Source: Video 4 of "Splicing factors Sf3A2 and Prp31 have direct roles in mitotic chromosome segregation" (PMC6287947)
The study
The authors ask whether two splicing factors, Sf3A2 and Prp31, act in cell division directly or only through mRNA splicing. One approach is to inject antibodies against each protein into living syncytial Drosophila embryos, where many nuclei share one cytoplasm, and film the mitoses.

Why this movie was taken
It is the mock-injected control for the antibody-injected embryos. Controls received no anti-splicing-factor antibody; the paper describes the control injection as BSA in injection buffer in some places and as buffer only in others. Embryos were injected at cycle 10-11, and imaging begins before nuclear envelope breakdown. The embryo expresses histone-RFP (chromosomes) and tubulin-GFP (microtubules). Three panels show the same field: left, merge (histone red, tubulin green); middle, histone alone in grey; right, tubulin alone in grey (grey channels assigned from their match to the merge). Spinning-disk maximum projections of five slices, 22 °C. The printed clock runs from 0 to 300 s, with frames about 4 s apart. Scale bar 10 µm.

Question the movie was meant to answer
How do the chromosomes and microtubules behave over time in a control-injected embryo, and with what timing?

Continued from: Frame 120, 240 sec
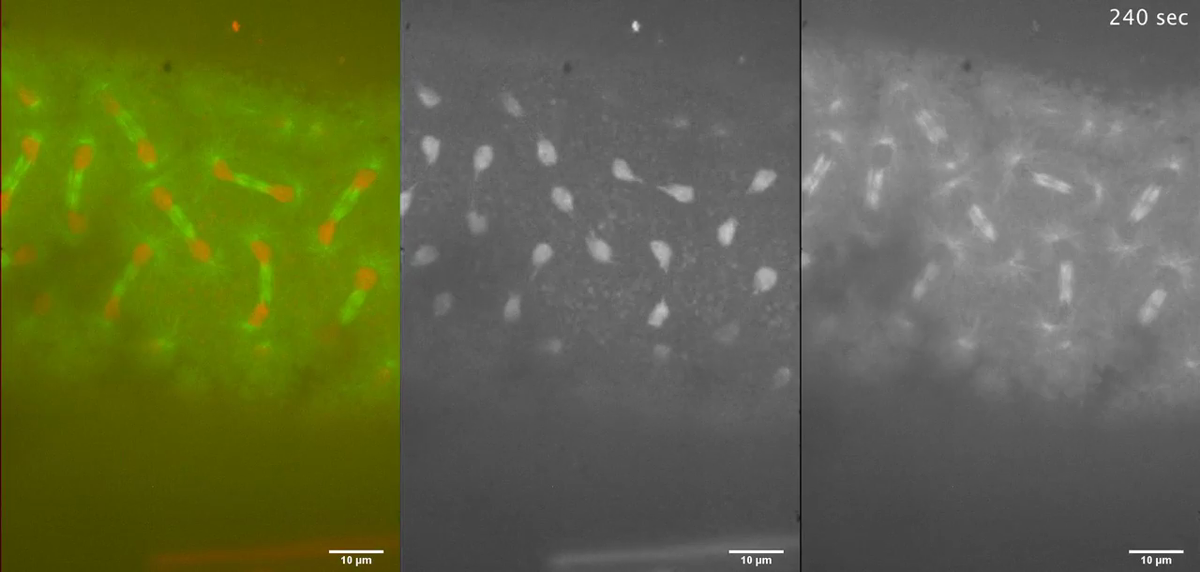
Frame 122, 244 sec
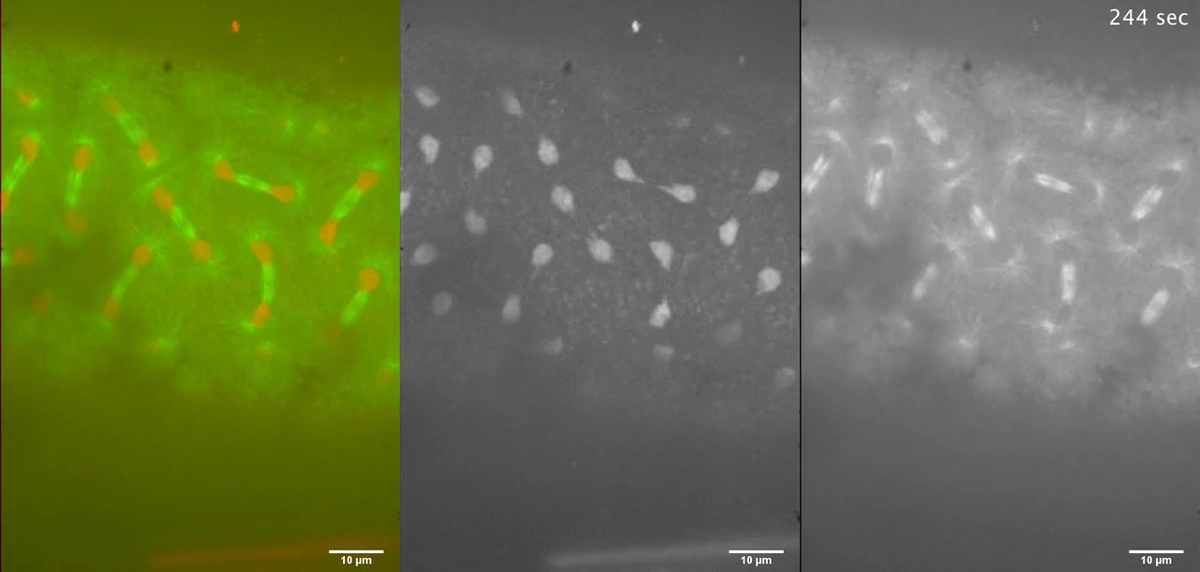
The sister nuclei remain in telophase, with no clear new step in these four seconds. Histone-RFP masses keep their compact oval or teardrop shapes and their spacing, and the central spindles keep their length, so elongation has probably almost stopped. Several masses still carry a fine tail pointing toward their sister. In the pair near the top centre-right, a thin chromatin thread again spans most of the gap, so its apparent thinning by 240 seconds was at least partly a matter of visibility. The last long arms are therefore probably still being drawn in, at a different pace in each nucleus.

Tubulin-GFP regains brightness across the whole field, including outside the embryo, so this does not report new polymerisation. The compact midzone bundles and the asters persist. The rounded tubulin-poor space around chromatin at the upper-left spindle end also persists, which makes a momentary focus effect less likely and fits early nuclear re-formation, though exclusion of tubulin by dense chromatin remains possible.

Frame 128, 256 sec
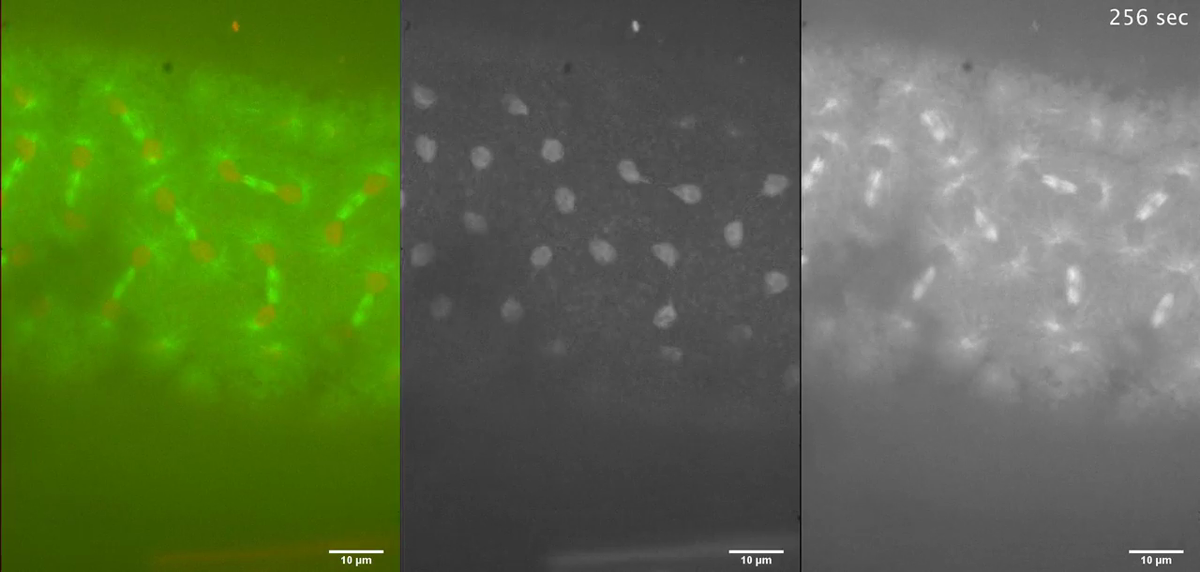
The sister nuclei advance through telophase, rounding up as trailing arms draw in, while the central spindle keeps them apart. Between 244 and 252 seconds, histone-RFP masses change from teardrops to rounder bodies in several nuclei, and the thread joining the top centre-right pair gives way to two separate tails. The vertical pair shows a last fine thread at 248 seconds. Cytoplasmic specks stay visible at 252 seconds, so this is probably real clearance. The whole histone channel dims at 256 seconds, so fainter chromatin cannot be read as decondensation.

Tubulin-GFP midzone bundles become slightly shorter and stubbier, and a dim waist deepens in some, most clearly in the vertical pair, so the two halves of the bundle stand apart. Sister spacing stays near 12 µm, consistent with elongation having ended. Rounded tubulin-poor spaces are now distinct around several chromatin masses, strengthening the case for nuclear re-formation without proving that envelopes have closed.

Nuclei toward one side of the field also drift outward by about 1–2 µm while those on the other side barely move, perhaps through cortical flow or pushing between asters.

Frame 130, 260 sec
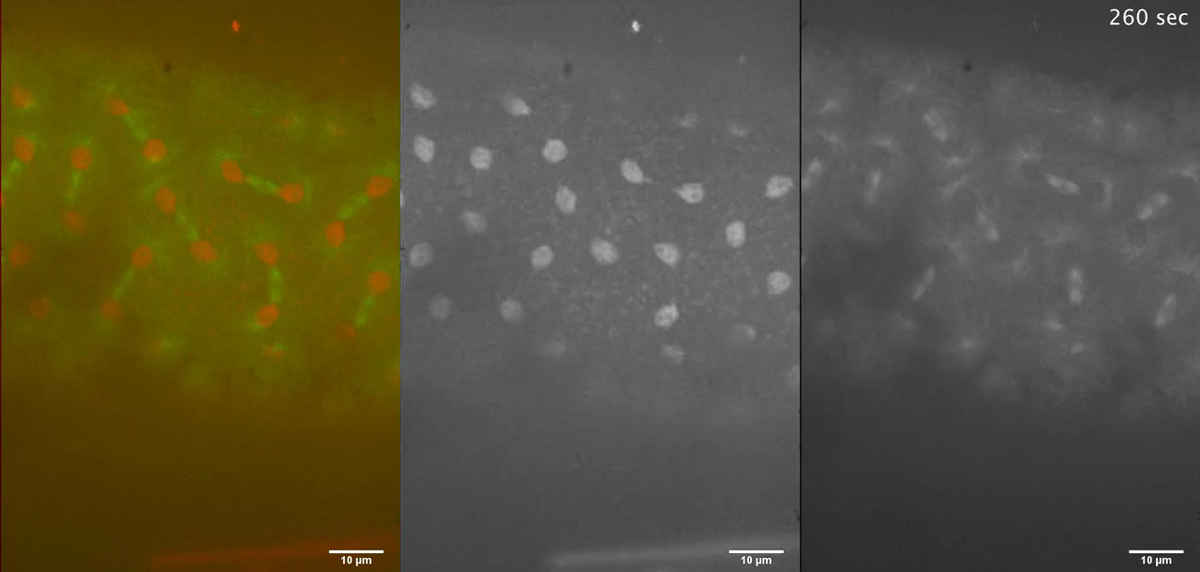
The sister nuclei remain in telophase, still tidying away their last chromosome arms. In the pair near the top centre-right, the two tails stay separate as histone-RFP brightens again, which supports the thread having really cleared by 252 seconds. One of these tails is now shorter, and the lower nucleus of the vertically oriented pair has drawn its pointed tail into a blunt corner. Arms therefore still seem to retract at different rates in different nuclei.

Several chromatin masses now look mottled, with small darker patches inside. This could be the first loosening of packed chromosomes as Cdk1 activity falls, but the masses have not clearly enlarged, and the recovered signal alone could reveal existing gaps.

Tubulin-GFP falls inside and outside the embryo alike, so this is not depolymerisation. The stubby midzone bundles keep their length and the asters persist, so the sister nuclei stay held apart.

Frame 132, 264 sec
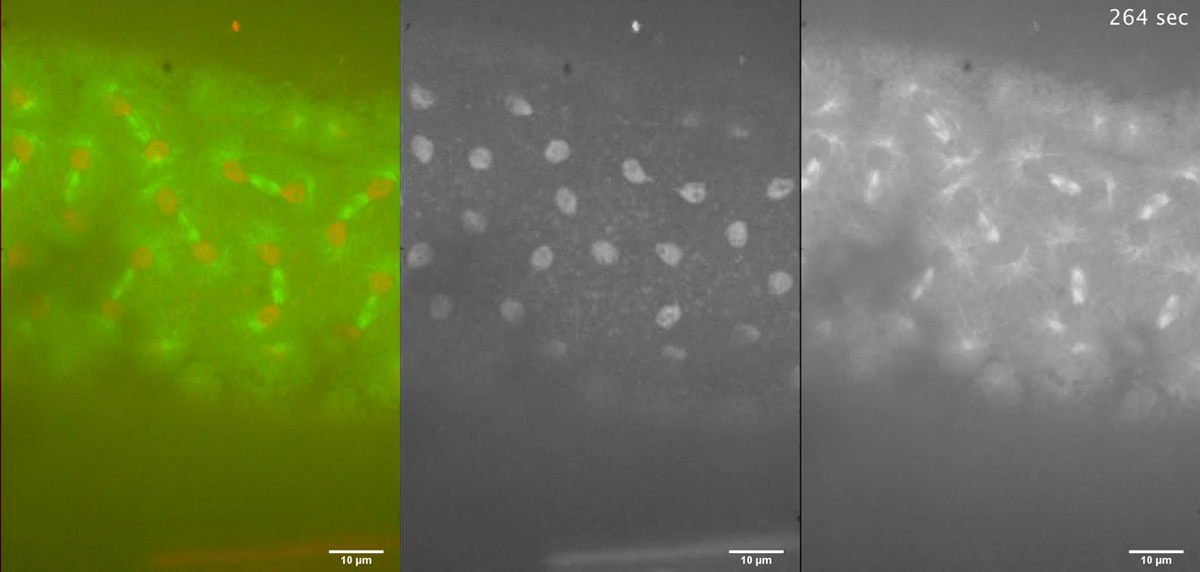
The sister nuclei remain in telophase, with sister spacing and midzone length holding over these four seconds, and the top centre-right pair keeping its two short tails. Histone-RFP shows darker patches inside several chromatin masses, and one at the right edge looks almost ring-like. The masses are also starting to swell, by about a tenth in area since 256 seconds. Growth and mottling together make brightness alone a weak explanation and fit chromatin beginning to loosen as Cdk1 activity falls.

Tubulin-GFP brightens inside and outside the embryo, so no new polymerisation can be inferred. Several midzones keep two bright halves with a dimmer waist. An antiparallel overlap should hold more microtubules, not fewer, so the waist probably marks a place where the bundle is pinched or has lost microtubules; no crosslinker marker tests this. Some polar asters form bars or arcs across the spindle axis, cupping the nuclei. These may be daughter centrosomes starting to separate for the next cycle, as other fly embryo studies show, or astral rays bending around the nuclei.

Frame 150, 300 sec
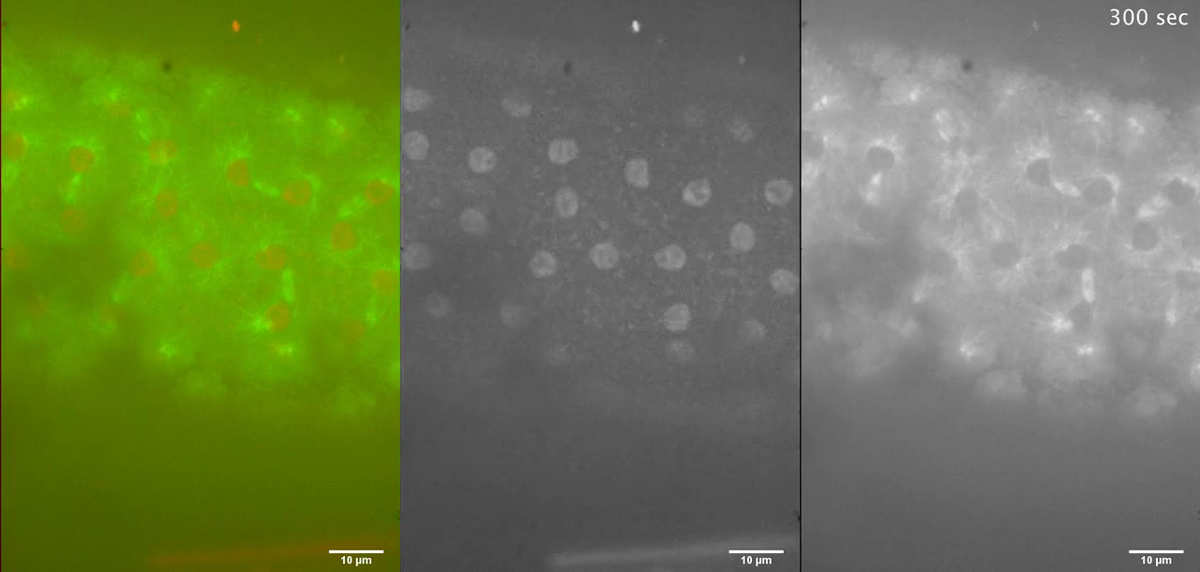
The sister nuclei leave telophase and re-form as separate interphase-like nuclei. Histone-RFP masses widen from about 4 to 5 µm, lose most of their tails and become paler. The growth is gradual and outlasts a brief channel-wide dimming at 288 seconds, so it supports real decondensation as Cdk1 activity falls.

The round tubulin-poor spaces around the chromatin, already present earlier in telophase, become much sharper from about 276 seconds and match the chromatin outline. They deepen as the chromatin loosens. That weakens simple exclusion by dense chromatin and suggests that re-formed envelopes are keeping tubulin out while nuclear import swells the nuclei.

The midzones disassemble unevenly: several fade or shrink against brighter cytoplasm, while the vertical pair keeps a stout bundle. Sister spacing stays at 11–12 µm, so asters or the cortex may now hold nuclei apart. Some asters look broad or doubled, fitting centrosome separation. This control embryo thus runs from prophase to nuclear re-formation in 300 seconds, with about 140 seconds between spindle entry and anaphase.

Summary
Nuclei of this syncytial fly embryo divide within one cytoplasm under a shared cell-cycle signal, probably Cdk1 and then APC/C. At 0–8 s they are in prophase, with condensed chromatin threads and two tubulin asters each. By 16–28 s microtubules enter the nuclear space and build bipolar spindles, implying that the envelopes have opened. Poles part from about 9.5 µm at 44 s to 13.7 µm by 124 s while chromosomes gather unevenly at the equator. Anaphase begins at 156–164 s in the first nuclei and by 168–172 s in the last. Chromatids approach the poles by 192 s, and most sets resolve by 204–212 s. Poles start to part again during this movement, from about 172 s, and reach about 18 µm by 224–228 s, so anaphase A and B overlap. Central bundles and asters replace the spindle; by 232–244 s sister masses lie about 12 µm apart and draw in their arms. Tubulin-poor spaces surround the chromatin from about 240 s and sharpen after 276 s, while chromatin swells and pales from about 260 s to 300 s. Whole-field tubulin changes, as at 228 s, are not biological.

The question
The movie answers this clearly for visible behaviour and only partly for exact timing. In this control-injected embryo, chromosomes condense, align, separate and decondense while microtubules form asters, bipolar spindles, central bundles and asters again. The 0 s frame shows prophase, 16–28 s spindle entry, 124 s the metaphase-like state, 156–172 s anaphase onset across the nuclei, 204–212 s resolved sisters, 244 s telophase and 276–300 s clear nuclear re-formation. Spindle entry to anaphase takes about 140 s. Without envelope or kinetochore markers, envelope breakdown, full alignment and anaphase onset are inferred. One embryo gives no range of variation, and alone cannot show what antibody injection changes.

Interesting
1. Dark gaps separate the cytoplasmic domains at 0 s, narrow to thin cracks by 124 s and have nearly all closed by 224 s; rounded lobes edge the embryo again by 264 s. Surface buds may spread until they touch during mitosis and round up again afterwards. In other work the membrane furrows around nuclei are deepest at metaphase and regress from anaphase (PMC4359736). Moderate confidence, because focus may contribute. Test with membrane and actin markers in deep z-stacks.

2. Chromosomes never form uniformly flat plates before anaphase: the vertical spindle's cluster is fairly flat by 152 s while the central one stays bent, yet sisters separate in both. Anaphase may tolerate splayed arms if kinetochores are aligned, or injection or imaging may disturb congression. The unevenness is clear, its cause uncertain. Test with a kinetochore marker in injected and uninjected embryos.

3. Arms clear unevenly: the top centre-right pair keeps a chromatin thread until at least 244 s, and the vertical pair shows a fine one at 248 s. Residual catenation or a long chromosome arm could delay them. Low confidence in the cause, and the threads are near the limit of visibility. Test by tagging specific loci and partially inhibiting topoisomerase II, measuring thread lifetime.

